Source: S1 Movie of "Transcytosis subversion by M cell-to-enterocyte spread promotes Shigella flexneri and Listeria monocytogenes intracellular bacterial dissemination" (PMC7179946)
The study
The authors grow human Caco-2 epithelial monolayers with Raji B cells, which turns some Caco-2 cells into M cells (the others are enterocytes), infect them from the apical side and follow the bacteria by live 3D confocal microscopy.

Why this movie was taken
To follow where bacteria are located inside an M cell over time. The Caco-2 cells stably express galectin-3-eGFP, a reporter of vacuole rupture: diffuse in the cytosol by default, it gathers at damaged vacuole membranes. The bacteria are S. flexneri M90T expressing dsRed and the adhesin AfaI. The M cell was identified earlier by WGA binding; WGA is not shown. Panels, left to right: FM4-64 (membrane dye), Shigella, Gal 3, merge (Shigella red, Gal 3 green; FM4-64 label in cyan). Spinning disc confocal, one frame every 5 min; printed clock 60 to 95 min, times in the paper being post-infection. Scale bar 5 µm.

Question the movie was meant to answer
What happens to the bacteria and to the galectin-3 signal around them over time within an M cell?

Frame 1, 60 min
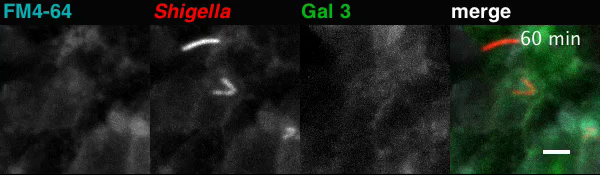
M cells are epithelial cells specialised to take up particles from the gut lumen and deliver them to the immune cells below. Here, Raji B cells have induced some Caco-2 cells to take on that role. Shigella exploits this entry route. In other epithelial cells, its type III secretion system drives uptake and then rupture of the vacuole, freeing the bacterium to grow and move by actin in the cytosol. Whether it breaks out in an M cell or is carried across inside a vacuole is what galectin-3 can test: this cytosolic lectin binds glycans on the inner face of the vacuole, which it reaches only once the membrane is torn.

At 60 min no such rupture is evident. Galectin-3 is spread diffusely through the cells, at levels that differ between regions, and forms no coat around any bacterium. Two rods meet at one pole in a V, probably sisters that have recently divided; a longer curved rod lies nearby, and more bacteria sit beside a membrane-rich patch strong in FM4-64. Without galectin-3 around them, the V pair could be in an intact vacuole, still outside at the apical surface, or already free with the damaged membrane dispersed. This one plane cannot tell these apart.

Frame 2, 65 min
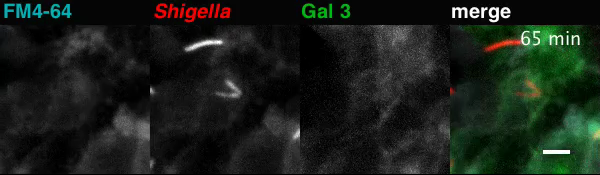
The V-shaped pair of Shigella is still held in place, and galectin-3 still reports no torn vacuole around it. The cytosolic lectin stays diffuse, without a rim or cap along either rod. The faint galectin-3 streak below the pair was already there at 60 min and follows what looks like a cell edge, so it is probably cytoplasm at a border rather than damaged membrane.

The pair, the long curved rod and the FM4-64-rich membranes all shift together by about 0.6 to 0.9 µm, so the tissue has drifted and the bacteria have not travelled. In the cytosol of other epithelial cells, Shigella propelled by actin can cover several micrometres per minute. The pair's unchanged V therefore makes sustained actin-based movement unlikely here, but a bacterium in an intact vacuole, one stuck to the surface by AfaI, or a free one that has not yet built an actin tail would all look like this. The bacteria beside the membrane-rich patch are now cut off by the field edge and cannot be judged.

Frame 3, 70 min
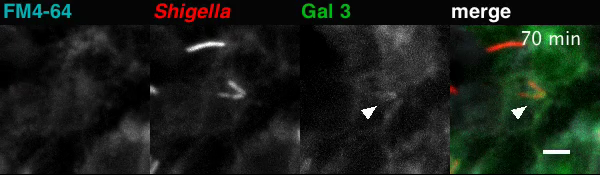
The M cell has probably begun to lose the integrity of the vacuole around the V-shaped pair. Galectin-3 now gathers faintly where the two Shigella meet and along the adjoining part of the lower rod, the site the authors mark with an arrowhead; at 65 min it was not distinct there. Local binding of this lectin suggests that the membrane has torn enough to expose its luminal glycans to the cytosol, probably through the action of type III secretion effectors.

If so, the pair was inside the M cell and enclosed until about now, making surface attachment or much earlier escape less likely. The signal is weak and does not outline both rods, so damage may be partial or recruitment just starting. The separate galectin-3 streak at the cell edge shifts with the pair and does not explain the new patch. The rods keep their V and only drift with the tissue: rupture, if begun, has not yet led to visible escape.

The pair is probably not alone. Another bacterium, carried into view at the field's edge by the drift, also bears a rod-shaped galectin-3 signal, nearly twice as bright as its surroundings. Its vacuole has probably torn too, though the movie does not show which cell it is in or when this began.

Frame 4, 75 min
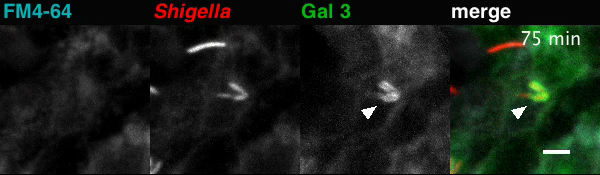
The vacuole around the V-shaped pair has now ruptured, which confirms the hint at 70 min. In five minutes galectin-3 has gone from a faint patch to a bright coat along the whole upper Shigella, the meeting point and the adjoining part of the lower arm. The M cell's cytosolic lectin therefore has wide access to luminal glycans. The coat hugs the rods, so the damaged membrane probably fits tightly and has not yet been shed. Dye bleed-through is not the cause, because the long curved rod is brighter in dsRed and has no coat.

The outer end of the lower arm stays uncoated. A dimmer gap sets it off, so it may be a separate bacterium in line, still in an intact vacuole or outside the cell; alternatively, one rod may be poking out of the torn membrane. The V has not moved or opened, so rupture has come before any visible escape.

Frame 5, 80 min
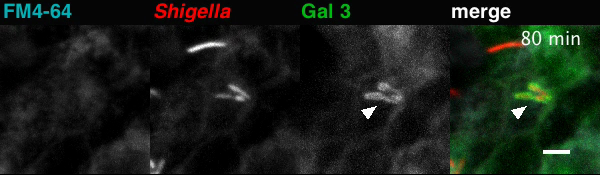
The M cell has now lost a second stretch of vacuole: the outer end of the lower arm, bare at 75 min, carries a galectin-3 coat along its whole length. The simplest reading is that intact host membrane still enclosed this segment at 75 min, so it was probably neither outside the cell nor poking naked through a tear; uptake and rupture within the same five minutes is less likely but not excluded. The narrow gap that still sets it off suggests a third Shigella in line, making this a group of three rather than the pair I described. Its later coat suggests separate or tightly partitioned vacuoles that failed one by one, each bacterium probably damaging its own.

Around the first two rods, the galectin-3 coat has dimmed unevenly. It has roughly halved along the inner part of the upper arm, while a rim remains around the tip where the arms meet and the upper arm's outer end is still well coated. Damaged membrane may therefore be starting to come away in patches; bleaching would be expected to dim the whole coat alike. All three hold their positions, so there is still no visible escape, and the long curved rod remains uncoated.

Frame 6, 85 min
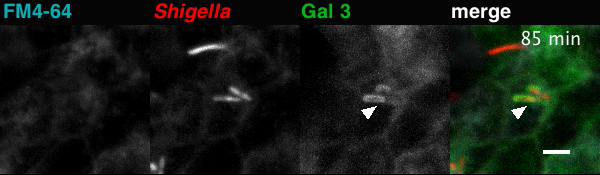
The M cell's torn vacuole membrane is now coming away from the Shigella. Galectin-3 has faded to near its diffuse level at the meeting point, the site of the first signal at 70 min, extending the loss that began along the inner upper arm. The inner part of the upper arm is bare but still clear in dsRed, while a cap of galectin-3 remains around the arm's outer end. Bleaching or a focus shift would hardly strip the coat from only part of an arm that is still visible, so bacteria are probably emerging from their membrane remnants into the cytosol. In HeLa cells, torn Shigella vacuole membrane is carried off along microtubules (PMC10844605); whether that happens here is not shown.

The outer part of the lower arm, which ruptured later, still has a well-defined sheath, and only the arm's inner end is thinly coated. Release may partly follow the order of rupture, although the cap on the upper arm shows that early-torn membrane can also persist.

The group has also rearranged. The upper arm now resolves into two short rods end to end, one capped and one bare. In the lower arm the gap has closed and the brightest stretch lies about 1.5 µm farther out, as if the inner bacterium had slid over its neighbour. That makes four Shigella likely. These are small movements, with no sign yet of sustained actin-driven travel.

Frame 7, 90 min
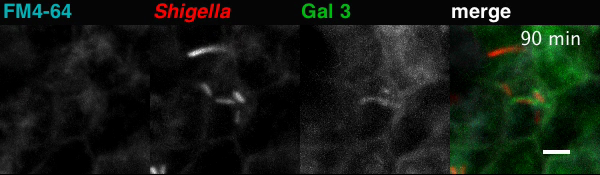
The Shigella are now breaking away from their torn vacuoles and dispersing, probably through the M cell's cytosol. The V has come apart: two rods without an obvious galectin-3 coat now lie clear of it, one about 2.5 µm beyond the outer end of the lower arm, the other, dimmer, about 3.5 µm from the former meeting point. Tissue drift, only about half a micrometre per interval, cannot explain this. After 25 minutes of near-immobility, such a jump within one interval suggests actin-based motility. Actin is unlabelled, though, and either rod could have entered from another plane: one end of the long curved rod is still sharp while the rest is fading, so the focal plane or the tissue is tilting.

Galectin-3 marks what they leave behind. A small cap persists at one end of the short rod still in the upper arm's place, and the lower arm's sheath has thinned and extends past its bacterium, so that cell may be sliding out of its remnant.

The upper and lower arms now hold one clear rod each. With the two outside, that makes four, matching the four segments seen at 85 min, so the dispersing rods may well be the missing members of the group.

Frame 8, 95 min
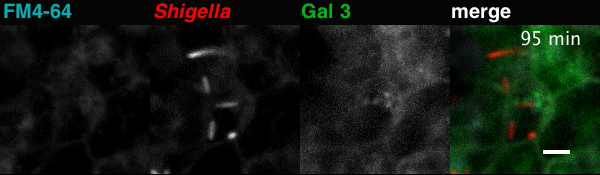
The Shigella have now left their torn vacuoles, and the M cell has lost most of the galectin-3-coated membrane. The lower arm's sheath is gone, although its apparent bacterium lies almost where it was. Galectin-3 remains only as a few faint specks near the old V, away from the two bacteria now several micrometres below. Diffuse galectin-3 persists, so bleaching alone is unlikely; remnants have probably broken up, been cleared or left the plane.

Four bacteria without an obvious coat are now scattered around the old site, one of them compact and bright as if seen nearly end-on. FM4-64 now outlines the cell borders, and the lower two lie just inside the side and lower borders of what is probably the same M cell, with no sign of having crossed. The bacterium beyond the lower arm's outer end has turned, and the short upper-arm rod has left its place. Five-minute gaps prevent matching it to either lower bacterium, but shifts of roughly 3.5 to 8 µm fit actin-based motility. In the study's companion movie of another M cell, moving Shigella carry villin-marked comet tails; here no tail is labelled. Less than half of the long curved rod is still in focus, so some changes could reflect a shift in plane.

Within about 25 minutes of the first galectin-3 signal, these bacteria have thus probably reached the M cell's cytosol rather than staying vacuole-bound for transcytosis. Their later fate is not shown.

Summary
M cells take up gut particles and normally carry them across the epithelium in vacuoles. Shigella can leave that route by breaking its vacuole, and cytosolic galectin-3 then binds the exposed luminal glycans. From 60 to 65 min the M cell's galectin-3 was diffuse and a V-shaped group of Shigella only drifted with the tissue. At 70 min galectin-3 gathered faintly where the rods met, and by 75 min it coated most of the group, so the vacuole membrane had ruptured. The outer end of the lower arm gained its coat only by 80 min. From 80 to 85 min the coat faded first along the inner part of the upper arm and then at the meeting point, and the group resolved into about four bacteria. By 90 min the V had broken up. At 95 min four uncoated bacteria were scattered around the site, two of them just inside FM4-64-marked cell borders, with only faint galectin-3 specks left behind. The bacteria probably moved by actin-based motility, as the companion movie shows with villin-marked tails in another M cell, but actin was not labelled here.

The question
In this M cell, Shigella sat without galectin-3 until 65 min. Their vacuoles then ruptured (first signal 70 min, strong coat 75 to 80 min), the coat was lost (mainly 80 to 95 min), and the bacteria dispersed uncoated (90 to 95 min), most likely in the cytosol. The movie answers clearly for rupture and for the rise and loss of galectin-3. It answers only partly for location afterwards: depth is not shown, the focal plane or the tissue shifted during the last 10 to 15 minutes, five-minute gaps prevent tracking individual rods, and WGA is not shown, so M-cell identity rests on the authors' earlier labelling. It follows one small group, with a glimpse of another galectin-3-positive bacterium at the field's edge, and shows neither how often this happens nor whether bacteria later reach neighbouring or underlying cells.

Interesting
1. Adjacent Shigella gained galectin-3 about five minutes apart, suggesting separate or partitioned vacuoles, each torn by its own bacterium. I am moderately confident; four bacteria is the best count, not a certain one. Faster 3D imaging with a vacuole-membrane marker and a secretion-activity reporter would test this.

2. Coat loss was patchy, starting beside the first rupture site, and clear dispersal came only after the coat had thinned. Torn membrane may hold bacteria until it is shed, with motility starting afterwards. In HeLa cells, remnants are pulled off along microtubules, and only about 30% of Shigella were free of them when motility began (PMC10844605), so shedding need not always come first. The order here is fairly sure, the causal link is a guess. LifeAct imaging of wild type and an *icsA* mutant would show whether actin tails strip the membrane or only follow its loss.

3. The long, bright curved rod showed no coat and no travel, but from 80 to 95 min more than half of its length faded from focus while one end stayed bright. It may have tilted, or the plane may have shifted. It could be extracellular, in an intact vacuole, or cytosolic after an earlier rupture; its length could mean delayed division. I am sure it was uncoated where visible but not of its location. Antibody staining before and after permeabilisation, with z-stacks, would distinguish an outside from an inside bacterium, and a vacuole marker would separate the two inside cases.

